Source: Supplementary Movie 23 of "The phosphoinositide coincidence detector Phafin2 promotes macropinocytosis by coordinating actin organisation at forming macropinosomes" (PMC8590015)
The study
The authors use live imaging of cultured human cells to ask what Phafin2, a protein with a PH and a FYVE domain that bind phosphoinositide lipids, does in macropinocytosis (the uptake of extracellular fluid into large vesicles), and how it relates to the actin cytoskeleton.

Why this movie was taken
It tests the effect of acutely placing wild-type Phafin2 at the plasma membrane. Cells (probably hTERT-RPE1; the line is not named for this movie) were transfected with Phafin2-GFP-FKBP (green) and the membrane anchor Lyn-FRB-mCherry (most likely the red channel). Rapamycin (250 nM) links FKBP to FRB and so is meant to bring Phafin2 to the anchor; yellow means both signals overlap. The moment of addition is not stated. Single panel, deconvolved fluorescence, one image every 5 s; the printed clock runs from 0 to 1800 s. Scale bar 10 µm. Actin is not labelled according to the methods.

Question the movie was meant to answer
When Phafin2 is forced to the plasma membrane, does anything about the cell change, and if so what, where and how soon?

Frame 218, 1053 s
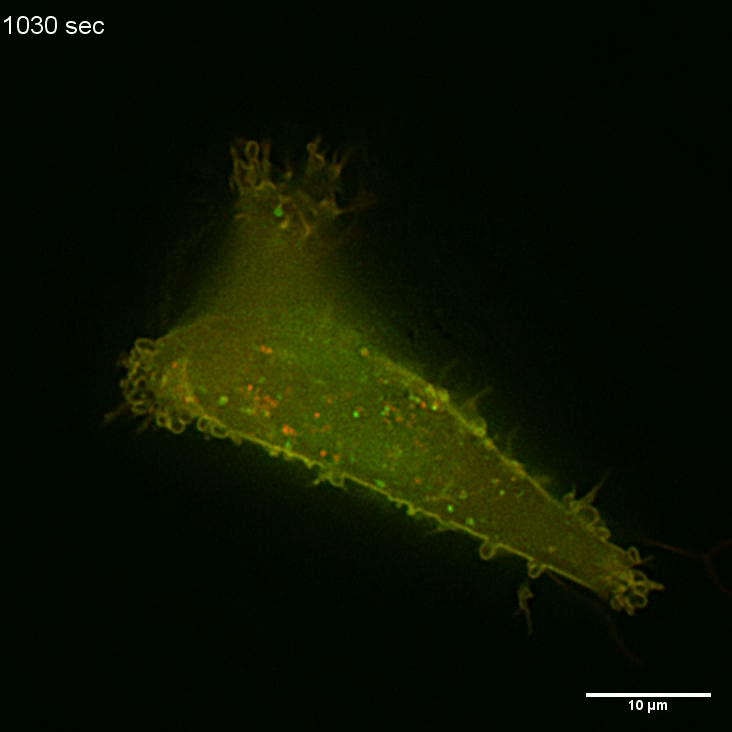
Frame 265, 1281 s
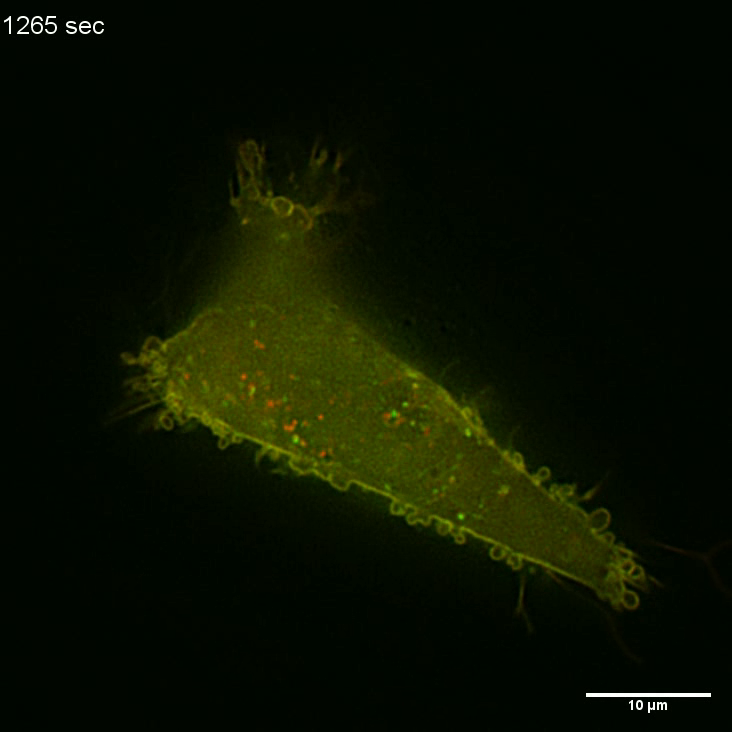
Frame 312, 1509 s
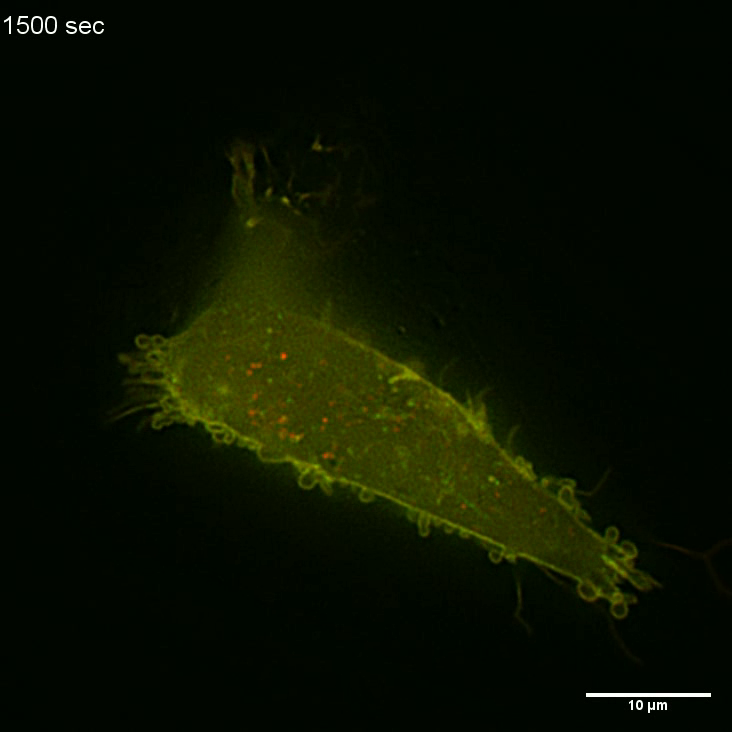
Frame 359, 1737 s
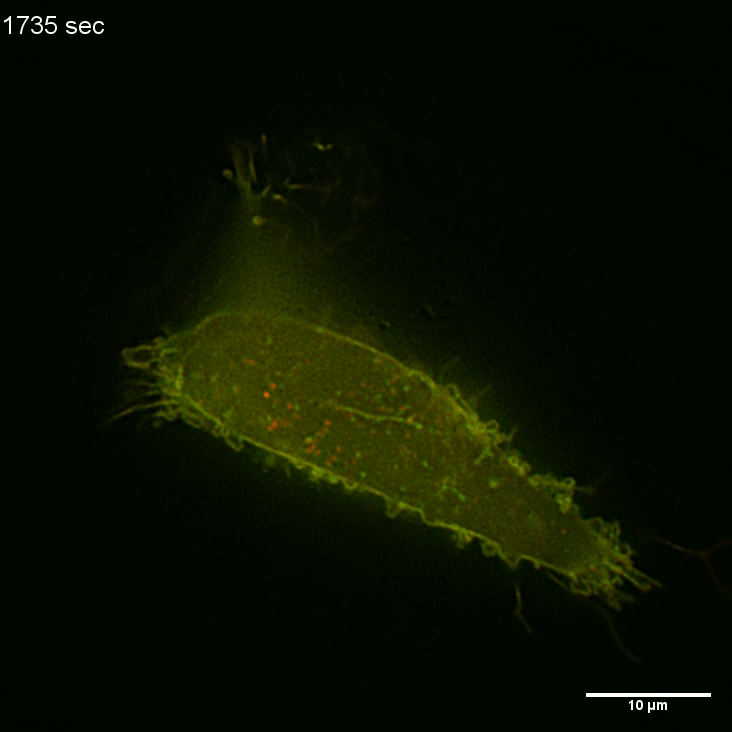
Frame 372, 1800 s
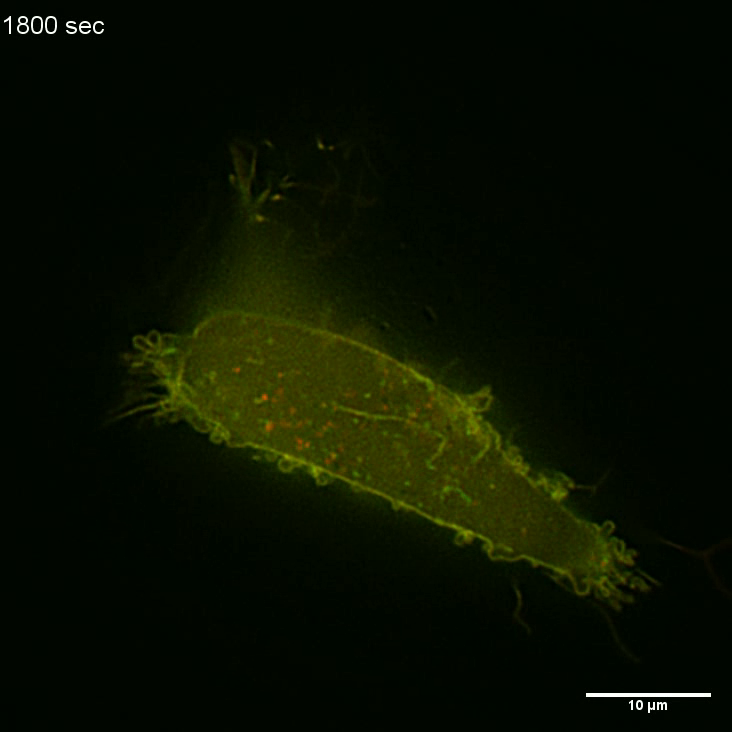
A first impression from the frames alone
A long internal line carrying both Phafin2 and Lyn appears late and lengthens, then gains a hooked continuation. From about 1660 to 1690 s on the clock a thin line carrying both markers appears inside the outline. It lengthens to several micrometres and by 1790 to 1800 s has a fainter part that hooks toward the lower flank. No line this long is seen at baseline or in the first minutes after rapamycin. Because it carries both signals it is probably plasma membrane: a buckle in the upper or lower surface as the retracting cell loses footprint, or a deep infolding or tubule. Buckling would be a way to store surplus membrane during contraction. A tubule would mean that Phafin2-bound surface membrane can be drawn inward without a vesicle closing. A groove pressed into the membrane over the nucleus is a third possibility.

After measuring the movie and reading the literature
Long membrane line grows inside retracting cell
About fourteen minutes after a lipid-binding protein was forced onto a cell's outer membrane, one thin line carrying surface-membrane marker grew to about 9-13 micrometres inside the shrinking cell, and similar lines grew late in one further cell of the five other movies examined.

What would settle this is missing. There is no z-stack, surface dye, anchor-only cell or contraction without Phafin2, so neither an opening to the outside nor a causal role for Phafin2 can be claimed.

The line itself is real. In this one cell nothing continuous lies on its path until about frame 340. From frames 342-344, some 14.5 minutes after rapamycin, a thin line appears and extends to about 9 µm within two minutes; a dim extension and a hook bring it to about 13 µm by eye. It is 0.3-0.4 µm wide and holds its position.

The first reader's baseline needs correcting. A 5-6 µm internal line exists before rapamycin but is nearly pure Phafin2, and short two-colour lines occur at the left margin soon after rapamycin. The late line has a green-to-red ratio of 1.3-1.6, against 0.93 at the edge and 2.2-2.5 in a Phafin2-rich network. It resembles surface membrane more than endosomal tubules, but is not identical to either.

Similar lines occur in one of five other movies. In Movie 24, six dark frames hold 1-2 interior ridges (longest 64 px), whereas frames 60-101 hold 4-12 (longest 124 px), some of them edge pieces. Some lines are rooted at the edge, bend or fork. Actin complicates this: one line carries strong Lifeact, another none. Movie 22 shows no such line, though the clip may be too short. Sampled frames of Movies 19-21 show none either, although those cells retract or bleb.

The best account is a narrow inward tubule or ventral fold of plasma-membrane-derived membrane, at about 65%. Compressed adherent membrane is known to store surplus area as tubules, weak cortical actin favours long surface tubules, and blebbing cells make inward tubules at bleb bases. Against it, cell area barely changes while the line grows (601 to 592 µm2), no end visibly meets the outline, and growth paused at a pre-existing punctum, so a macropinosome- or endosome-derived tubule stays at about 25%.

The paper scores retraction and blebbing and does not mention these lines. S6c shows this cell only 5 minutes after rapamycin; S6a, a latrunculin image, shows similar-looking internal lines without comment. What is new is a sighting in two cells of a known kind of membrane behaviour, late after Phafin2 recruitment. Its mechanism is untested.

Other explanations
1. Tubule from an endosome or an unclosed or collapsing macropinosome still carrying Lyn (about 25%). For: red/green punctum on the path at about 75 px from frame 280, where growth paused; greener than the edge. Against: comparator tubules are Lyn-poor; some Movie 24 lines root at the edge.
2. Broad buckle or ventral fold cut by the focal plane (about 25%, included in the best explanation). For: left part fades in within about 40 s. Against: stepwise extension, hook, 0.3-0.4 µm width.
3. Focus drift showing a pre-existing fold (about 5%). For: focus did change when rapamycin was added. Against: smooth mean signals later, lower edge stays sharp, extension is local.
4. Nuclear groove or rim (about 3%): less likely because it carries Lyn and hooks; no DNA marker.
5. Actin cable with bleed-through (about 1% here, actin is unlabelled). In Movie 24 it is a real confounder: ridges on stress fibres give R 65, G 62 and R 29.5, G 30.5, and the left line R 60, G 81; only the late line (R -2.5, G 40.7) is cleanly free of it; the right-line measurement (2, 14) was weak.
6. Splice or compression artefact (about 1%): persists about 29 frames in both channels.

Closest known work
NEAREST: PMC4490354 (opened by passages). Release of stretch makes adherent cells form membrane reservoirs, and above 12% tubules, longer with greater compression. Same: loss of area and thin inward tubules. Differs: imposed stretch, almost instantaneous formation, resorption of reservoirs in about 2 min; here a self-retracting cell, growth over about 2 min, persistence to the end of the clip.
PMC13213987 (opened by passages): tubular invaginations elongate inward at the base of expanding blebs, shown by electron microscopy. Differs: transient, tied to one bleb, no Phafin2.
PMC5537229 (opened by passages): long plasma-membrane tubules when PI(4,5)P2 rises or cortical actin is weak; cites actin drugs making tubules in many cell types; microtubules and dynein extend them. Differs: trigger.
PMC8590015 (source, opened by passages): retraction and blebbing only.
LEFT AS NEW: only the sighting of such lines late after acute recruitment of Phafin2, in 2 cells.

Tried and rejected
My first report called the interiors of Movies 19-22 saturated. That was wrong: it came from display gain. Clipped pixels are 0-3%, so these now count as sampled negatives. My statement that lines were "much rarer" in the dark rested on no clean count; it is replaced by a check. The first script failed on an import. One baseline-tubule crop missed its target (redone). Automatic edge/interior classes in a check merged outline and interior and were discarded. A check lists contain outline pieces and the Movie 24 ruffle. Movie 24 has no detected scale bar, so lengths there are given in pixels. A search for latrunculin-induced tubulation gave no direct hit.

